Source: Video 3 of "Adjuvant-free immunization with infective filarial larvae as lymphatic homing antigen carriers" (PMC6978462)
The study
The authors chemically label live infective third-stage (L3) larvae of the parasitic filarial nematode Litomosoides sigmodontis with fluorescent dyes or a foreign protein, put them on or in mouse skin, and test their behaviour and their possible use as antigen carriers.

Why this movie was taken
It is part of the live imaging of labelled larvae in skin. The ear dermis of an anaesthetised mouse was surgically exposed and stained before larvae in liquid were laid on its surface, not injected. Red: larva labelled with the amine-reactive dye TRITC. Green: antibody staining for the lymphatic markers Lyve1 and podoplanin; because Fc receptors were not blocked, it also marks tissue macrophages. Single panel, fluorescence stereomicroscope. The supplement gives one snapshot every 2 min (the general methods say every 30 s); 18 frames. The printed clock reads 4:32:36 PM on the first frame but is invalid on the last, so total duration is uncertain. Printed scale bar 250 µm.

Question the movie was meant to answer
How does a labelled larva behave when placed on the surface of exposed dermis, and what is its position relative to the tissue over time?

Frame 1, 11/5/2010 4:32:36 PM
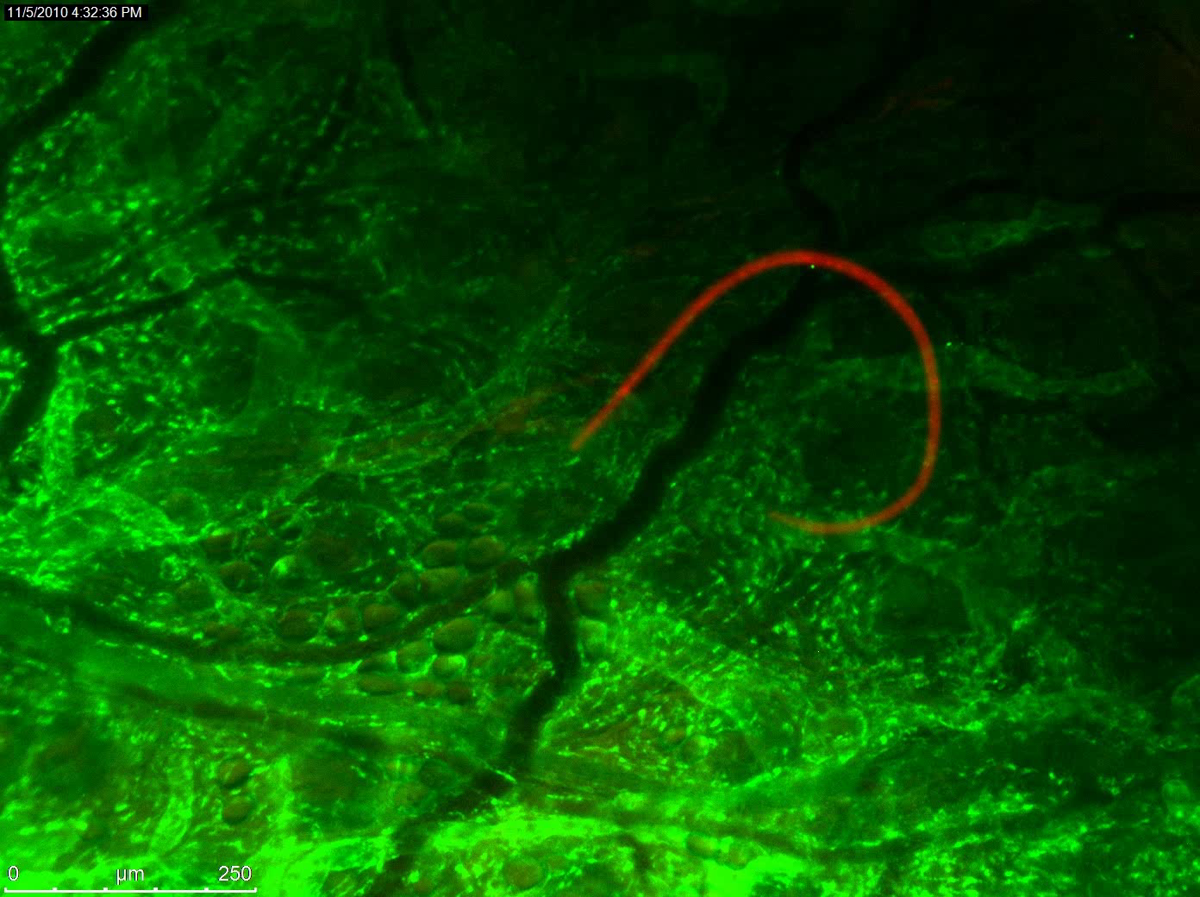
The system is an infective L3 filarial larva meeting mouse dermis. In natural infection, mites deliver these larvae into skin, and they are known to travel through lymphatics toward the pleural cavity (PMC5438187). A nematode moves by contracting longitudinal muscles against a pressurised body and stiff cuticle, so it bends rather than shortens, and it needs something to push against. TRITC binds amines and outlines the whole animal; the study reports that such small dyes stain the intestine and internal structures as well as the cuticle. The experiment asks whether a labelled larva laid on exposed dermis still moves, and whether it stays on top or enters.

The larva now lies in one open, hook-shaped bend. It is roughly 0.75 mm long, the usual size of this stage (PMC4844152), brightest in its middle, with a small bright spot near one end and dimmer tips. It crosses a dark, branching channel, probably a blood vessel, without being interrupted, which fits a position above the tissue, although a widefield view cannot prove depth. Its fainter ends may be tapered, out of focus or slightly covered.

Around it, the small bright antibody-stained bodies are probably largely macrophages, while the broader, dimmer bands could be lymphatics. Rounded cells clustered along vessels resemble adipocytes. The larva's hook crosses one such band, but overlap does not show entry. One frame cannot show whether it is moving, or which end is the head.

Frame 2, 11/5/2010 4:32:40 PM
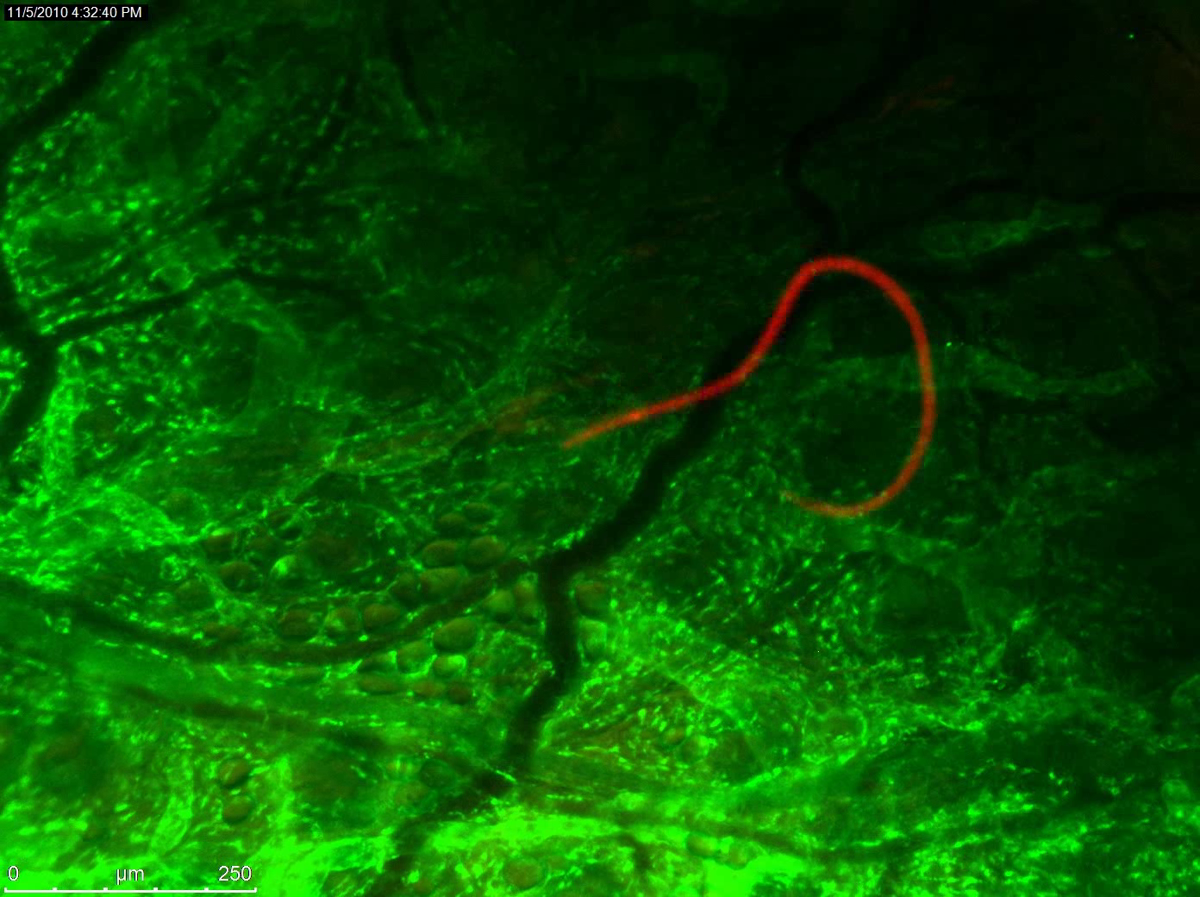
The larva is alive and moving under its own muscle power. In 4 s by the printed clock, much shorter than the stated sampling interval, its single hook gains a counter-bend and becomes an S, while the surrounding vessels and stained cells stay put, ruling out stage drift. In nematodes, such reversals come from dorsal and ventral muscles contracting in opposition along the body, with the pressurised cuticle springing against them; that is probably happening here, so TRITC labelling has not abolished motility.

The middle of one arm swings sideways by roughly 75 µm and now lies partly along the vessel, yet neither the vessel nor nearby cells are visibly pushed aside. Such free swinging fits a stretch lying in surface liquid. It is not proof: another larva in this study, injected into the dermis, swings by a comparable fraction of its length while one of its ends stays still. Both ends shift only about 10–25 µm, so the larva is reshaping rather than travelling. The ends may be lightly held by tissue, or the bending may simply give little thrust in liquid.

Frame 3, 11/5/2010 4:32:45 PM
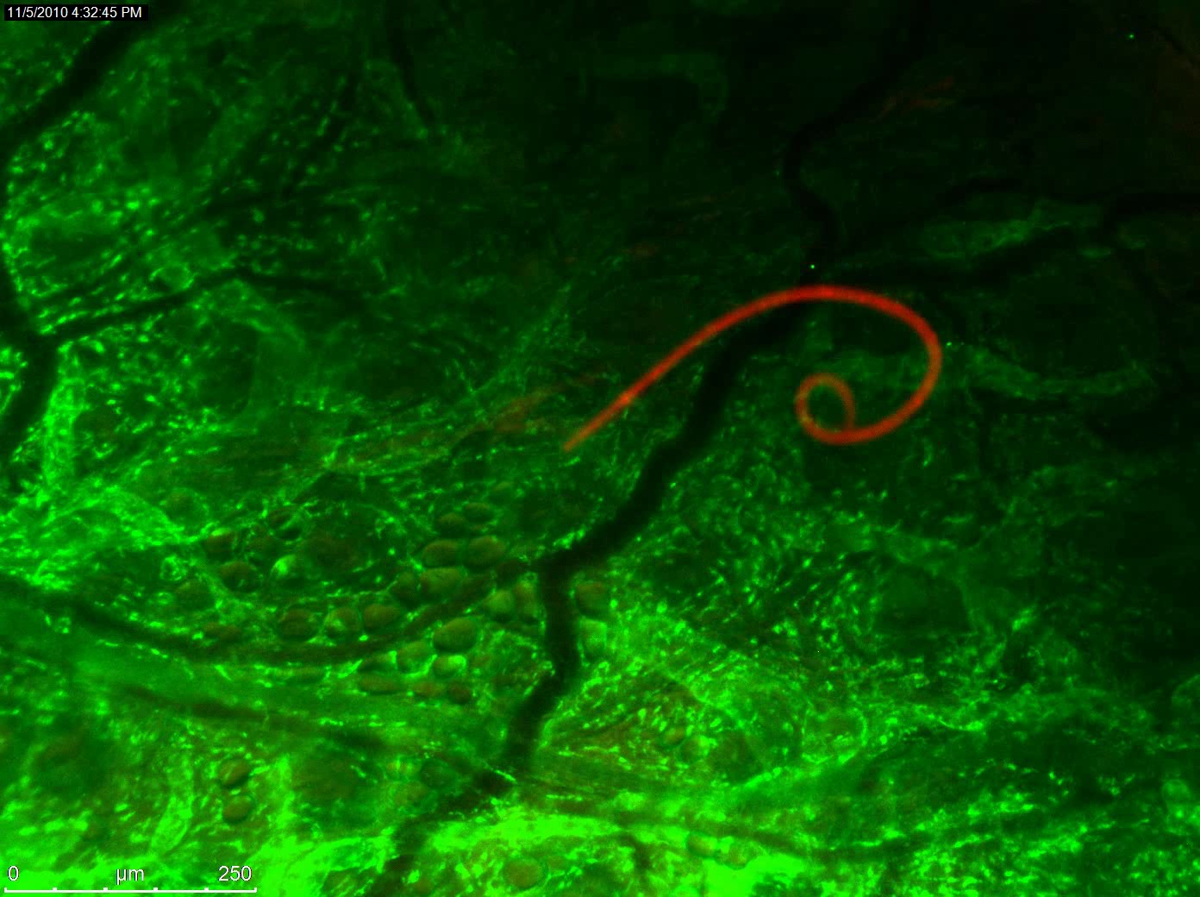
The larva is now coiling one end tightly while its opposite end works almost like a pivot. In 5 s the free end curls into a loop about 60 µm across, bringing its tip back against or across its own body. Strong contraction along one side there probably drives the curl, with the opposite muscles relaxed. The counter-bend over the vessel has meanwhile opened into one smooth arc, so curvature is changing along the whole body.

The coiling tip moves roughly 90–100 µm, so the earlier idea that both ends might be held no longer fits. The far tip stays within a few micrometres while the body beside it swings to a new angle; it may be lodged in or stuck to the dermis, though weak local bending could also leave it there. The free coiling, with no visible displacement of tissue, supports most of the larva lying in surface liquid. Neither penetration nor net travel is evident.

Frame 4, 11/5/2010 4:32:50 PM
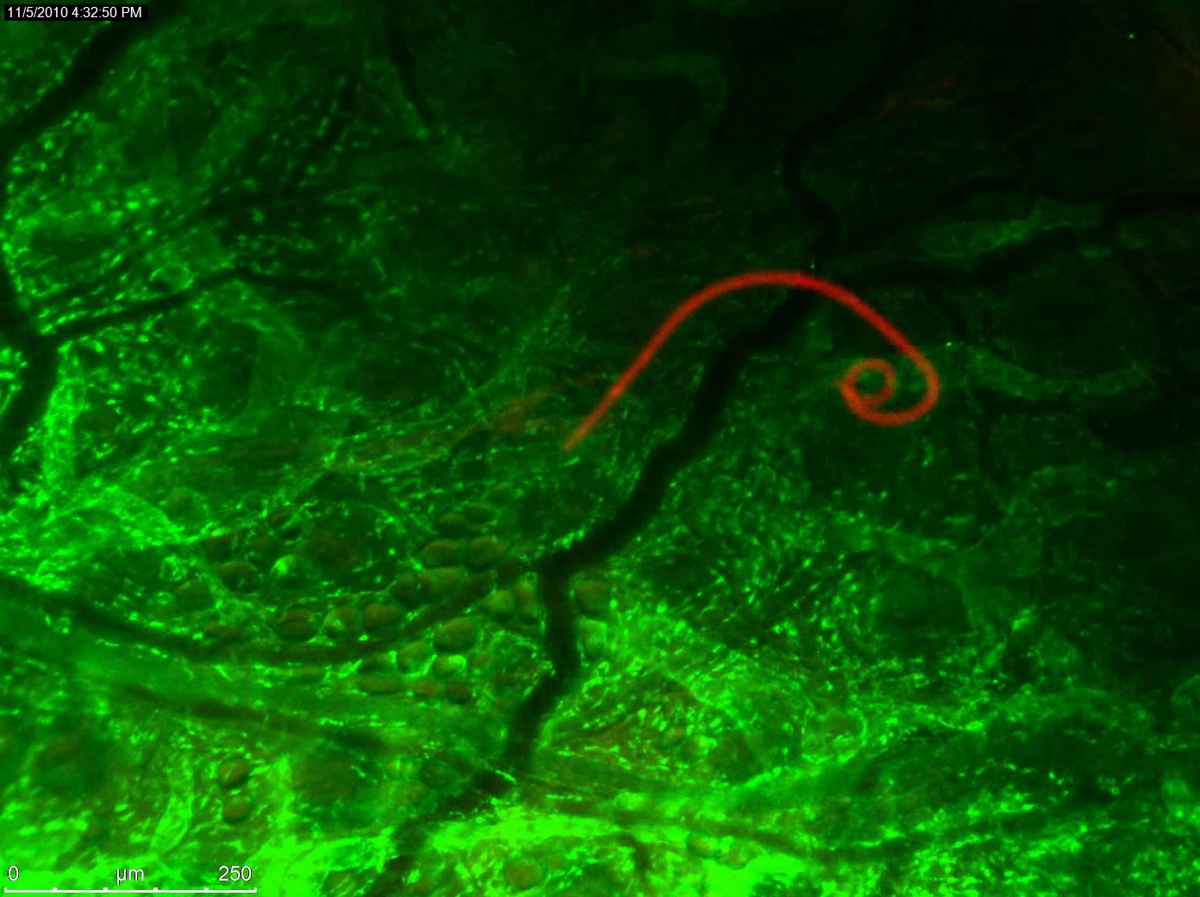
The larva is winding its free end tighter, from a single loop into a spiral of slightly more than one turn, with the tip apparently lying across its own body. The coil also shifts about 45–50 µm in 5 s. The broad outer arc has sharpened into a narrow bend beside the coil, while the stretch behind it has straightened and a gentler bend has formed nearer the opposite end. The body still curves in one direction throughout, so muscles on one side probably dominate, with the strength of contraction being redistributed along the body.

The opposite tip has barely moved, although the body beside it turned by roughly 10°. This second stable interval strengthens the idea that the tip is lodged or adhering, but does not prove it. The visible body length is roughly unchanged, so no substantial stretch has slipped into the dermis. The vessel and stained cells beneath stay undisturbed, which again fits bending in surface liquid.

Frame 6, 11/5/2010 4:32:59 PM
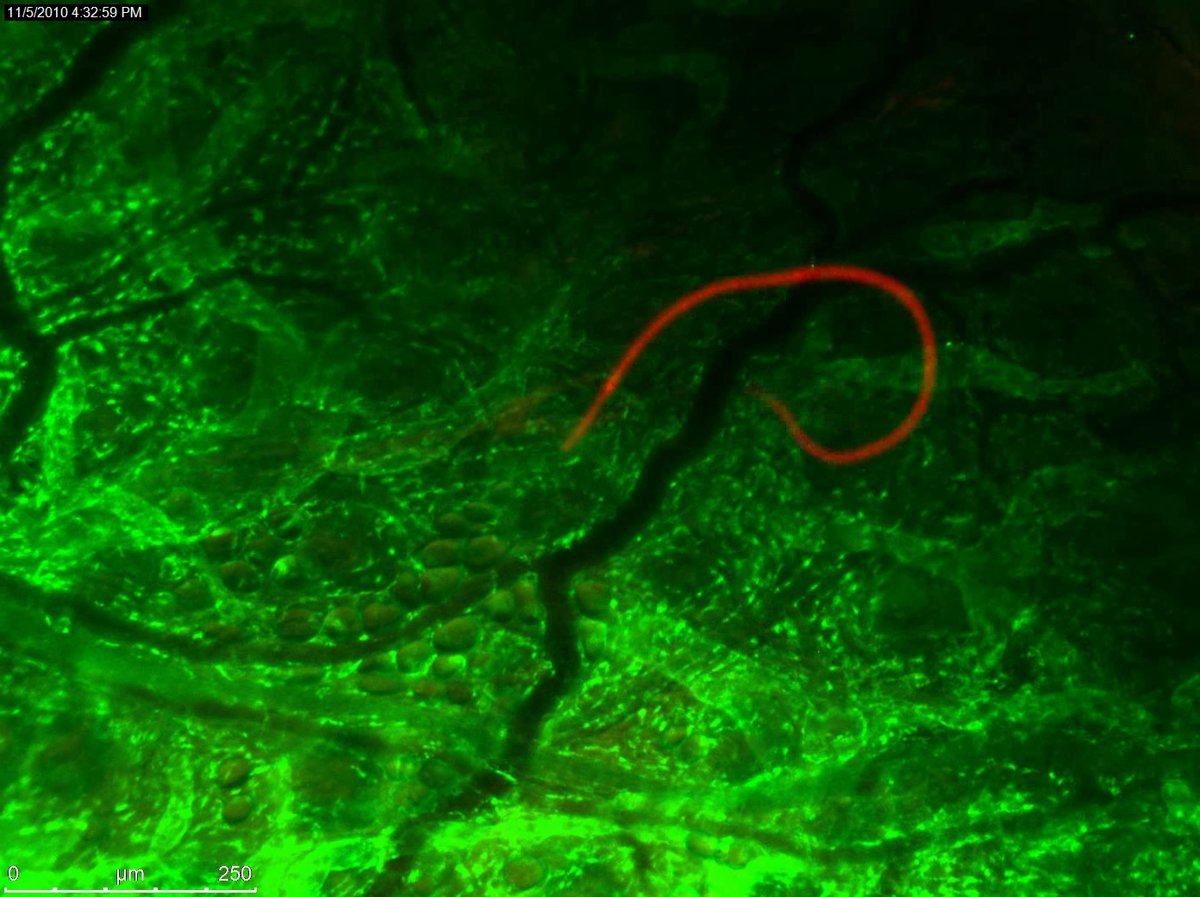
The larva is now reversing its coil, which shows that the spiral was a passing posture, not a fixed cramp. Over 9 s the tight spiral first loosens into a wider loop, then opens into a broad arc, and the free tip sweeps roughly 140 µm toward the vessel in the last 4 s. Relaxation of the muscles on the inner side, with recoil of the pressurised cuticle, could account for the opening. The tip region, however, has also bent slightly the opposite way, which suggests the opposing muscles are now contracting there.

The far tip again stays put, while the body between the two ends reshapes, so the lodged-or-adhering explanation gains support without telling us which. The free tip looks fainter than before and may have tilted out of focus or dipped slightly into tissue. Visible length is still about 0.75 mm, so no long stretch has entered. The larva is probing or thrashing in place, without net travel.

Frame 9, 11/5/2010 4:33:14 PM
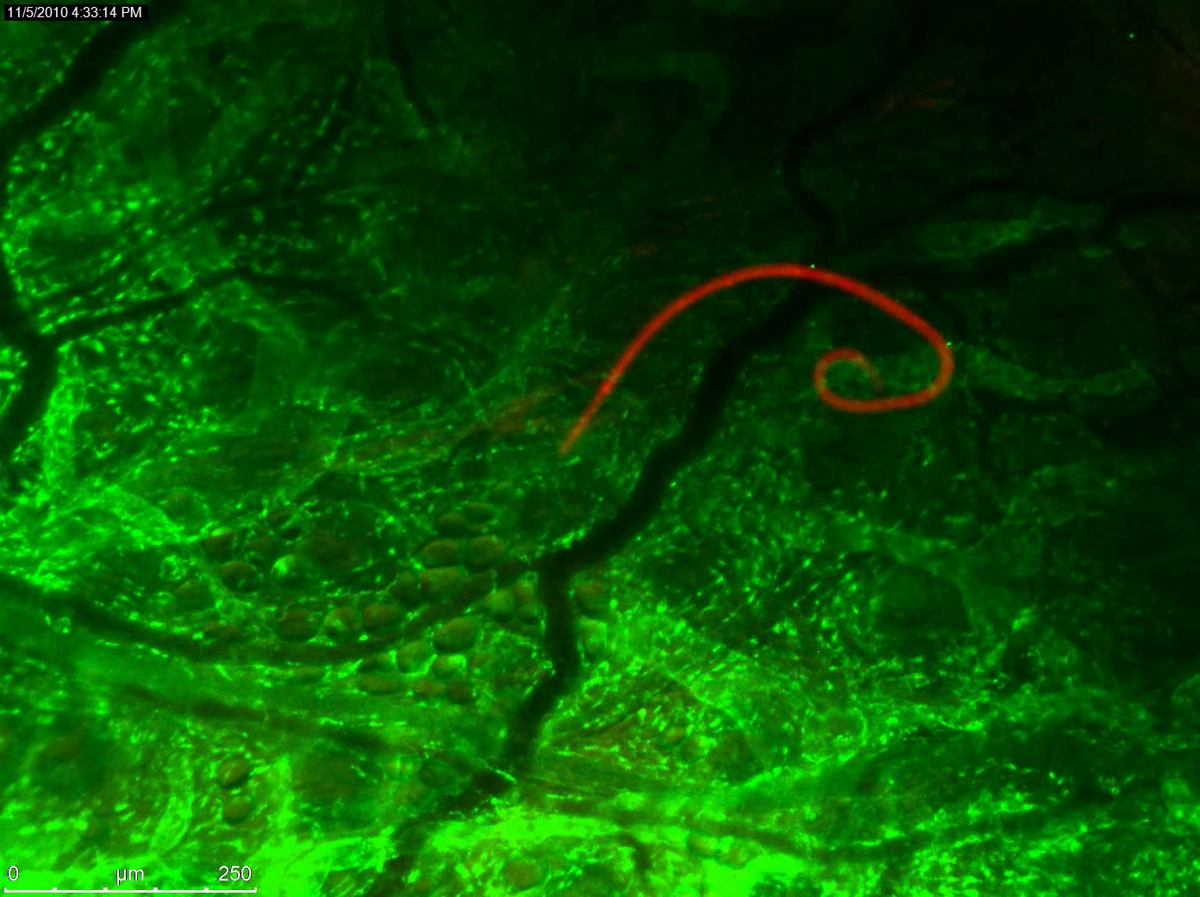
The larva repeats the coil-and-release cycle, so coiling now looks like a recurring motor pattern rather than a single response. In the first 5 s its long arm straightens with a slight counter-bend, while a moderate bend forms where it crosses the vessel and a tighter one forms nearer the free end. Over the next 5 s the free end winds into a loop about 70 µm across, toward the same side as before, so muscles on that side have probably regained dominance. By 4:33:14 the tip hangs free inside a partly opened hook, and the bend behind it, about equally tight, lies some 35 µm farther toward the free end.

The faint free tip stopped roughly 25 µm short of the vessel, then swept back about 120 µm without visibly dragging tissue. Its last stretch was dim and wider than usual, so brief tilting out of focus or movement during the exposure is likelier than the dip into dermis suggested earlier. The far tip holds to within a few micrometres even as the adjoining body swings about 20° and returns, again like a pivot. Visible length remains near 0.75 mm: vigorous bending, but no net travel or detectable entry.

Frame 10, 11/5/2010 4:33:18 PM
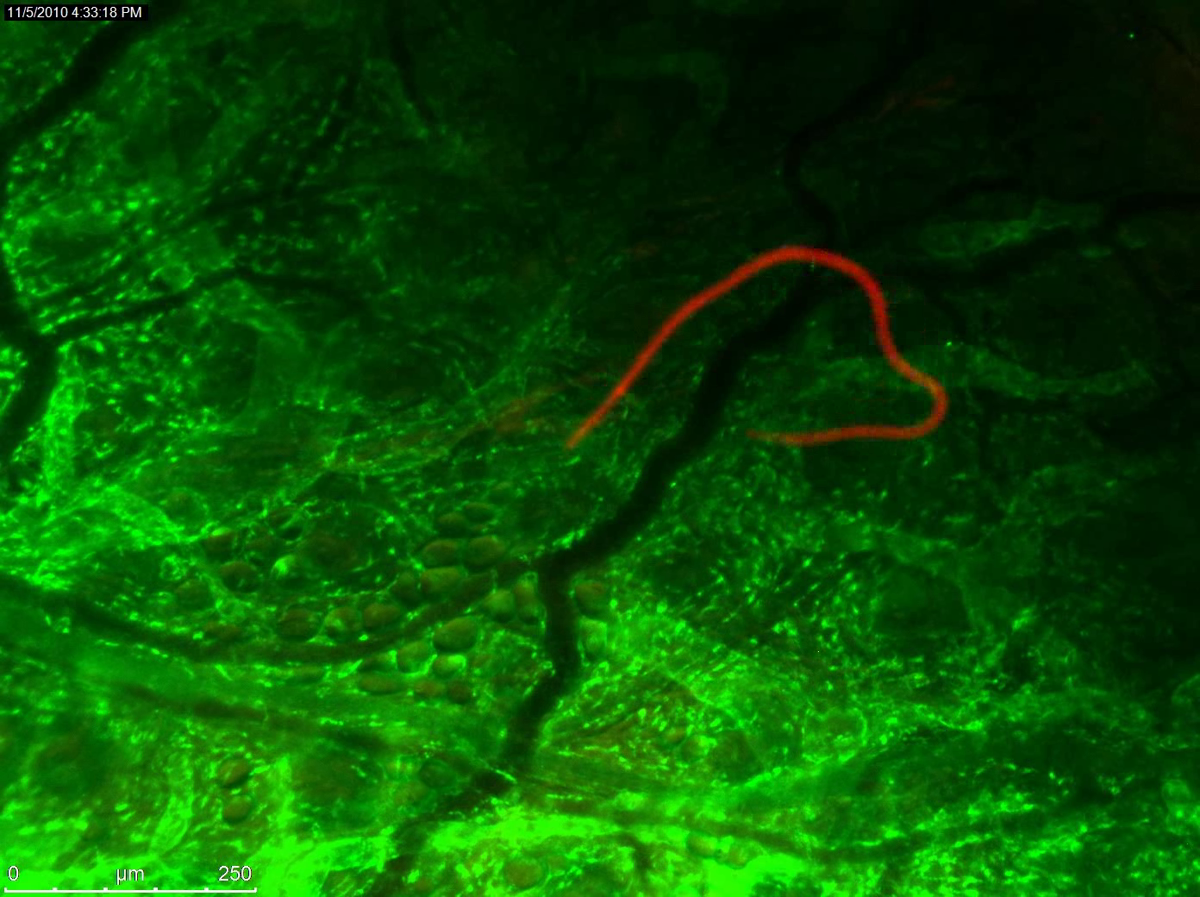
The larva is throwing its coil open again, and its body now carries alternating bends instead of one dominant curl. In 4 s the free end straightens and its tip sweeps roughly 140 µm back toward the vessel, stopping short of it. Just behind the remaining sharp bend, a new counter-bend appears where the body had been a smooth arc, and the bend over the vessel tightens. Neighbouring stretches are probably contracting on opposite sides, closer to an undulating wave than a one-sided curl. The sharp bend now lies nearer the free tip, so it may be travelling along the body, but two snapshots cannot separate that from new bending.

The pivot tip moves about 10 µm, roughly along its own axis. If that is real, the tip is loosely held rather than firmly anchored. Visible length stays near 0.75 mm and the tissue is undisturbed, so this still looks like surface thrashing without detectable entry.

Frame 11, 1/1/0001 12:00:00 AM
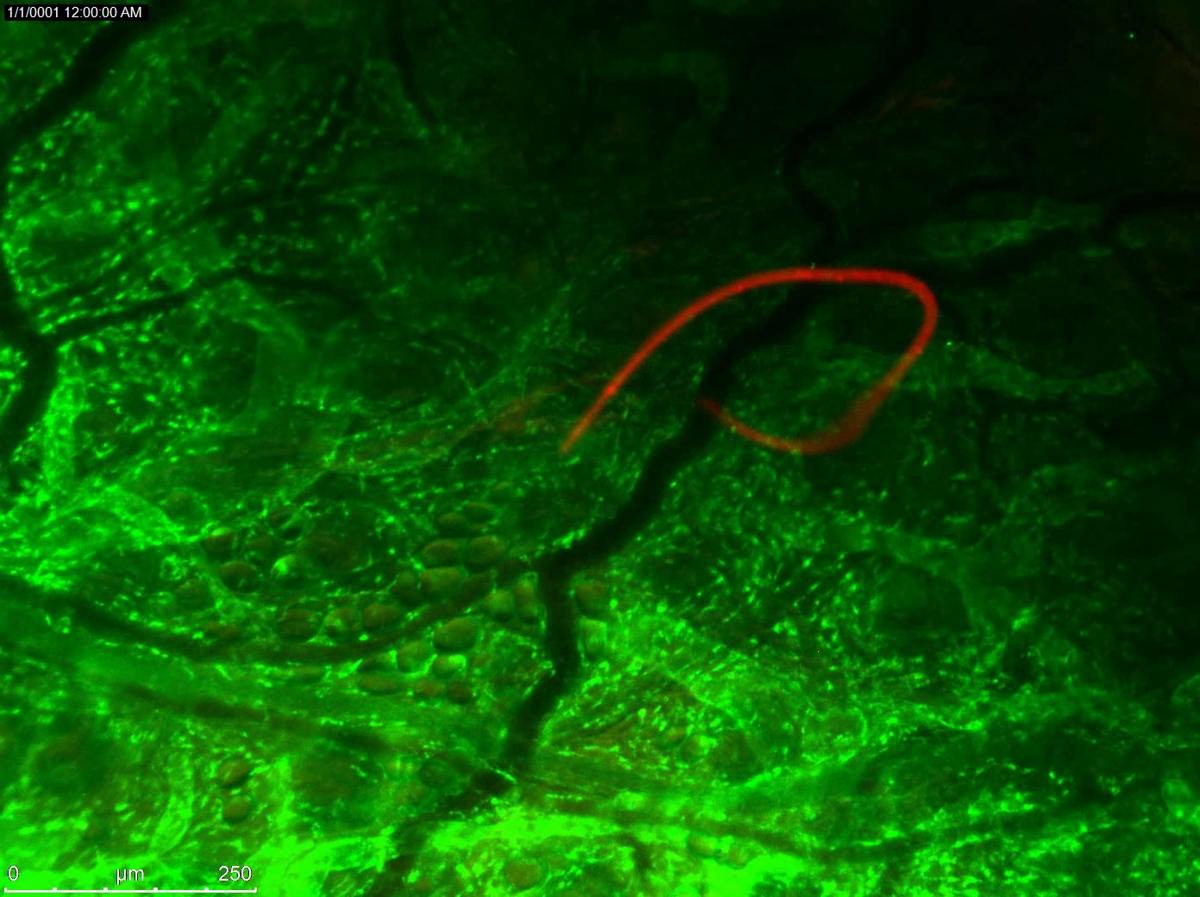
The larva keeps flexing. It has replaced its alternating bends with curvature almost wholly in one direction, so muscles along one side have probably become dominant again. The counter-bend is gone, the stretch over the vessel has flattened, and the free tip has advanced about 50 µm until it overlies the vessel. The sharpest bend now lies farther from that tip, by roughly 95 µm, which gives no support to a bend steadily travelling toward it. The clock has become invalid, so no speed can be given.

Part of the free arm is dim and about twice its usual width while the tissue beneath stays sharp, so that stretch was either sweeping during the exposure or raised out of focus. Either fits a body free in liquid.

The opposite tip slips back about 7 µm, undoing most of its previous small shift, and still acts as a loose pivot. With length still near 0.75 mm and the dermis undisturbed, the labelled larva remains vigorous but shows no net migration or detectable entry.

